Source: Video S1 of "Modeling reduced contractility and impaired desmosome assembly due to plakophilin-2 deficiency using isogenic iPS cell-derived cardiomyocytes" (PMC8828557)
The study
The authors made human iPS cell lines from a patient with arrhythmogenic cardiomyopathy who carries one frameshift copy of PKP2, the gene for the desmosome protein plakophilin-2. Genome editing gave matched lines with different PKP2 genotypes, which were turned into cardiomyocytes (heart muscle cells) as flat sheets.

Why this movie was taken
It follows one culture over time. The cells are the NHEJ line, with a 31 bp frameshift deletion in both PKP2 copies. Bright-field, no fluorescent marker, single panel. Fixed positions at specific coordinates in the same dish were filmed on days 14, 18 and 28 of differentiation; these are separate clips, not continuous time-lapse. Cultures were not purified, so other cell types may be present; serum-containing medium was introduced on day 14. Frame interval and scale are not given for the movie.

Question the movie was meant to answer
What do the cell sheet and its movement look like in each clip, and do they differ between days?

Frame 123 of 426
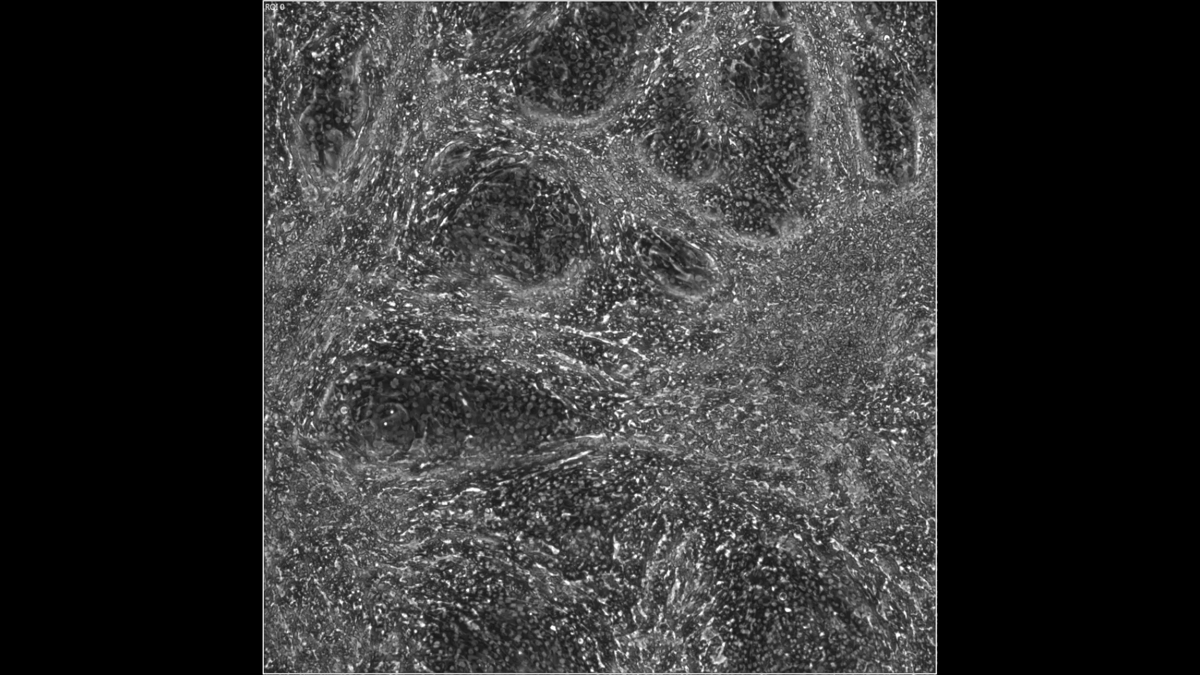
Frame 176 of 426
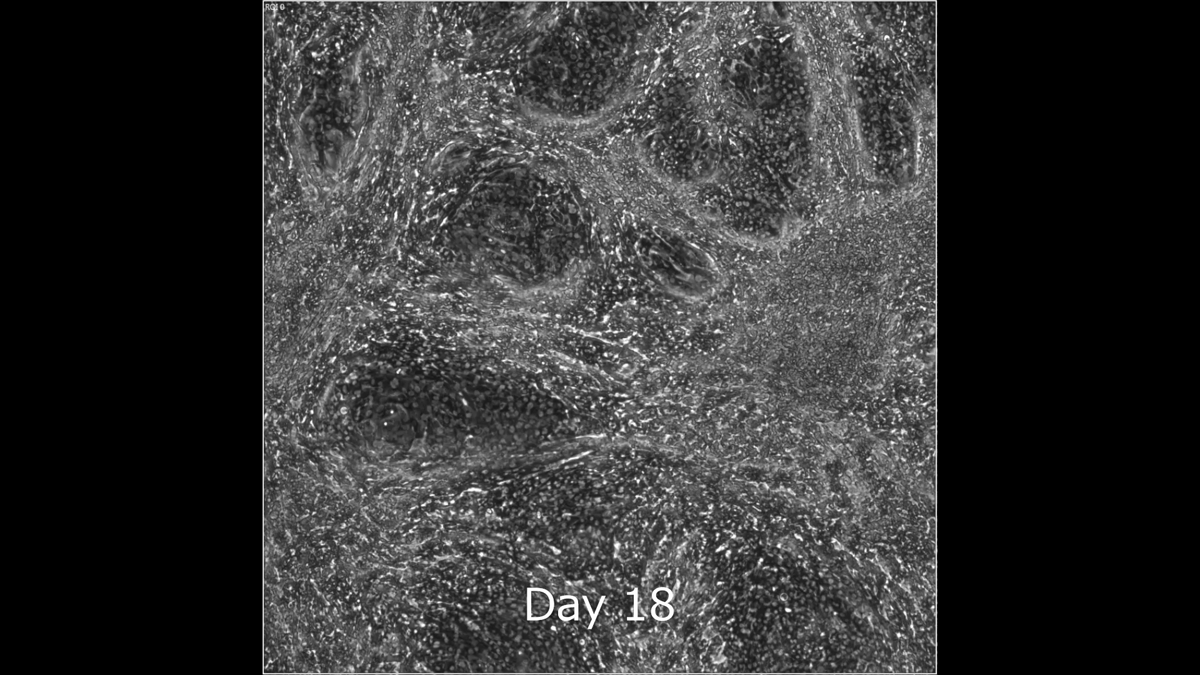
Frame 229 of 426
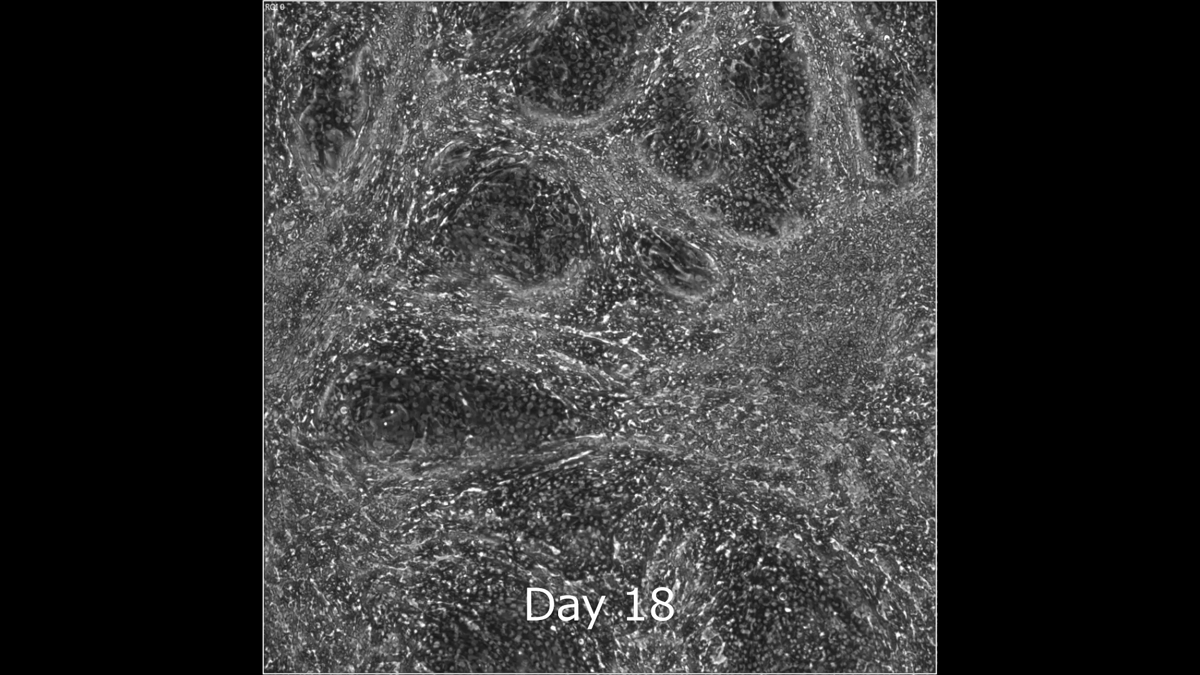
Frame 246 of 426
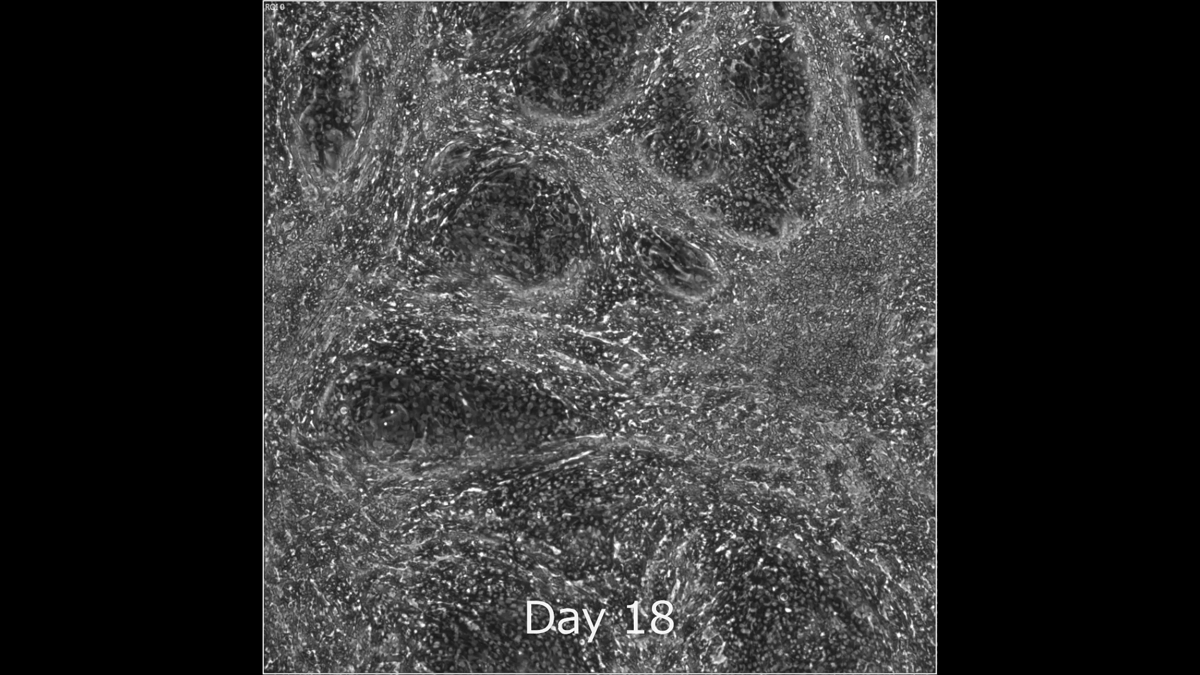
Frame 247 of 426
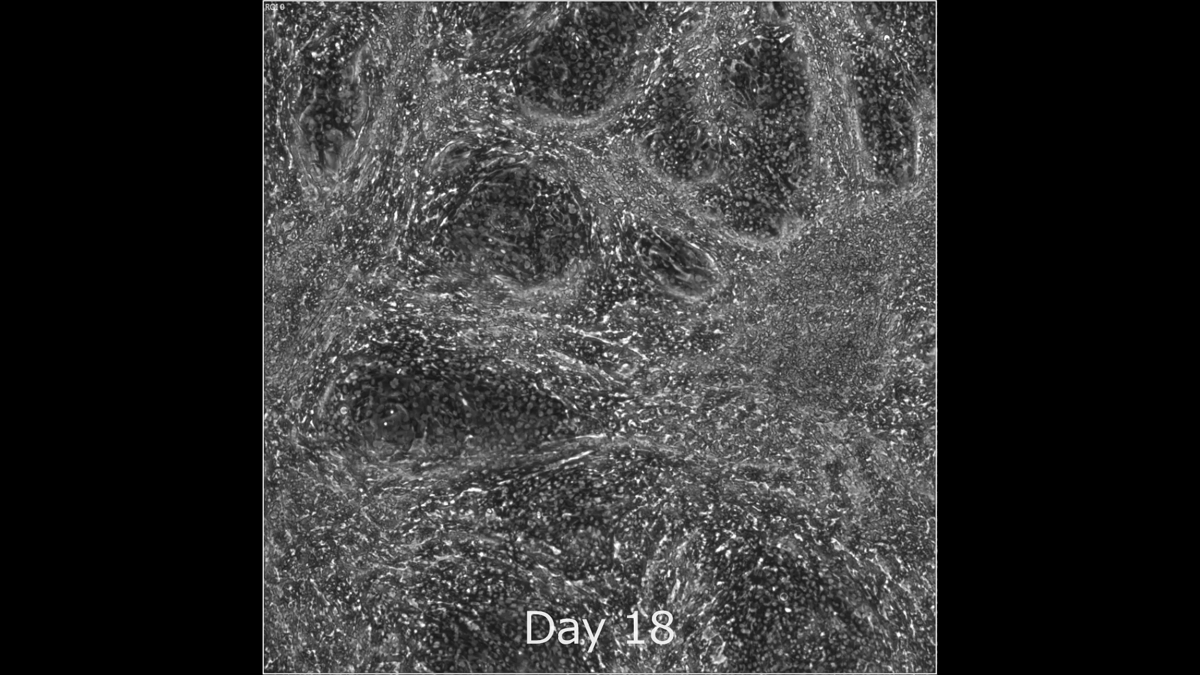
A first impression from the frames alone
The day 18 rhythm may be a wave circulating around non-beating patches rather than a sheet driven by a pacemaker. Movie: the right side peaks at about 129, 152, 176, 199, 222, 246 and 270, the left 7–9 frames later, and the lower left at about 190, 213, 237 and 260, which is 14–15 frames after the right. The right fires again about 9 frames after the lower left. The three regions therefore fall at roughly 0, 0.35 and 0.6 of the cycle, so some muscle is active through most of it. Established: slow conduction around inexcitable obstacles favours re-entry, and lower plakophilin-2 can reduce connexin-43 and slow conduction. Inference: the evenly spread phases and very steady interval fit an excitation loop around the quiet patches. The notes read the fixed lags only as coupling. A regular pacemaker with slow or winding conduction gives the same three-point order.

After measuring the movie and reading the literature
Slow contraction spread, with no closed loop seen
In one day-18 clip of PKP2-deficient human heart cells, each beat appears first at the right edge and last in the lower centre about 85% of a cycle later, and no closed loop is visible, so a source beyond the right edge plus slow conduction explains it best, though neither the source nor the voltage was seen.

What is missing comes first: the beat's source is outside or at the edge of the frame, contraction is not voltage, and no stimulus was given, so neither focal drive nor re-entry can be proved from this clip. It is one field of one culture.

The first reader saw parts of the day-18 sheet contract in a fixed order spread over the cycle and proposed a wave circulating round the quiet patches. The order is real. The loop is not shown.

Eight of 8 sites beat at 23.33 frames with fixed lags, 42 of 43 intervals lying within 23.2-23.5 frames. Shortening appears first at the right edge, sweeps left between the dark patches, reaches the left side, descends to the lower left and ends in the lower centre 19.7 frames later, 85% of a cycle.

The decisive test was the reader's own: does phase wind through a full turn? With neighbours up to three blocks apart, none of seven step limits up to eight frames gives a winding path, and 3,523 of 3,616 blocks are connected. The test finds a synthetic rotor at 18 of 18 settings and a false loop in a focal wave at 0 of 18. Against this, winding does appear if larger jumps are allowed. It depends chiefly on counting a nearly nine-frame step over about five blocks in the lower centre as conduction, about 15 times slower than the measured band. Most tissue beyond that step is earlier to the right and at the bottom edge; one row rises slightly the other way, near measurement scatter. The wave also has too little time, 3.6 frames against at least 7.4, to return straight to the right edge.

On day 28 the right again leads the left, by 11.5-13.7 frames, much as on day 18, although the cycle is 40% longer. That suits a separate pacemaker, but the sites are not identical and the tissue changed between days. A seeming return path on day 28 was the moving caption.

The controls do not settle a genotype effect: Hetero day 18 is tighter at the 80% level but close to NHEJ at 95%, and HDR is broad.

So the supported part is slow, winding spread, which the paper already reports for these cells (Fig 2D, Fig S3A, Video S2). It found connexin-43 not significantly changed, so that mechanism is unsupported here; sodium-current loss, seen in PKP2-knockout micro-tissues, is untested. Extra wavefronts entering at the bottom and upper left leave room for a larger circuit beyond the frame. I give re-entry of any kind about one chance in eight, and that larger circuit one in ten.

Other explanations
A. Re-entry round the visible patches, closed by very slow conduction across the LC/lower-right border (about 3%). For: shortest-arc phase gives a full turn if the 8.8-frame jump counts as conduction; row 62 rises slightly beyond the border. Against: needs about 15-fold local slowing; most lower-right onsets are earlier to the right and at the bottom edge (2.4-3.0 versus 3.5-4.0).

B. A larger circuit partly outside the frame (about 10%). For: early onsets at the right and bottom edges and a strip lit from the upper left; 0.85 of the cycle is visible. Against: no return path seen; similar lag with a longer cycle on day 28. Not excluded.

C. Several independent pacemakers (about 2%). Against: 8 of 8 sites share one interval with fixed lags.

D. Passive pulling or analysis artefact sets the order (about 1%). Against: sites shorten in sequence from a flat baseline, two measures and both clip halves agree. Individual blocks may still be passive; the trace at (40,66), on the border itself, is mixed and weak.

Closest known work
Nearest: PMC8828557 (source, opened): same cells, slowed propagation and 2:1 block by motion mapping. Left as new: only a regional timing map of this one clip and a negative loop test.

PMC4452796 (opened at passages): neonatal rat monolayers with spontaneous re-entry mapped by calcium over a full rotation, stable 255 ms period; videomicroscopy rhythms above 3 Hz were assumed re-entrant. Same: stable rhythm, label-free video. Differs: rate here is about 1.3 Hz if real time, and no rotation is found.

PMC10932571 (opened at passages): PKP2-knockout iPSC micro-tissues have lower conduction velocity and no functional sodium current, without Cx43 upregulation. Same: slow conduction without PKP2. Differs: engineered tissues, and no re-entry seen in the passages returned.

PMC7070090 (abstract only): rings of hiPSC cardiomyocytes carry spontaneous re-entrant waves; closed rings, calcium imaging.

PMC6062105 (abstract only): micro-obstacles slow conduction and cause wavefront collisions in an engineered excitable line.

PMC2742576 was tried and is not in the open collection; not used.

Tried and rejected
Looped footage. Whole-field drift (median shift at most about 0.06 px). Winding across the gap as proof of re-entry: rests on one 8.8-frame jump. A bottom-edge return path on day 28: caption animation. Beat-interval jitter as a source test: intervals too uniform to tell. Control comparison of phase spread: mixed, with passive motion likely in HDR. Day 14: best single period explains only about 40%, so folded timing was not used. My earlier wording that all day-28 sites rest together for over half the cycle was wrong: strong-site onsets span 13.7 of 32.65 frames (0.42), or 0.59 counting one weak upper-left site.

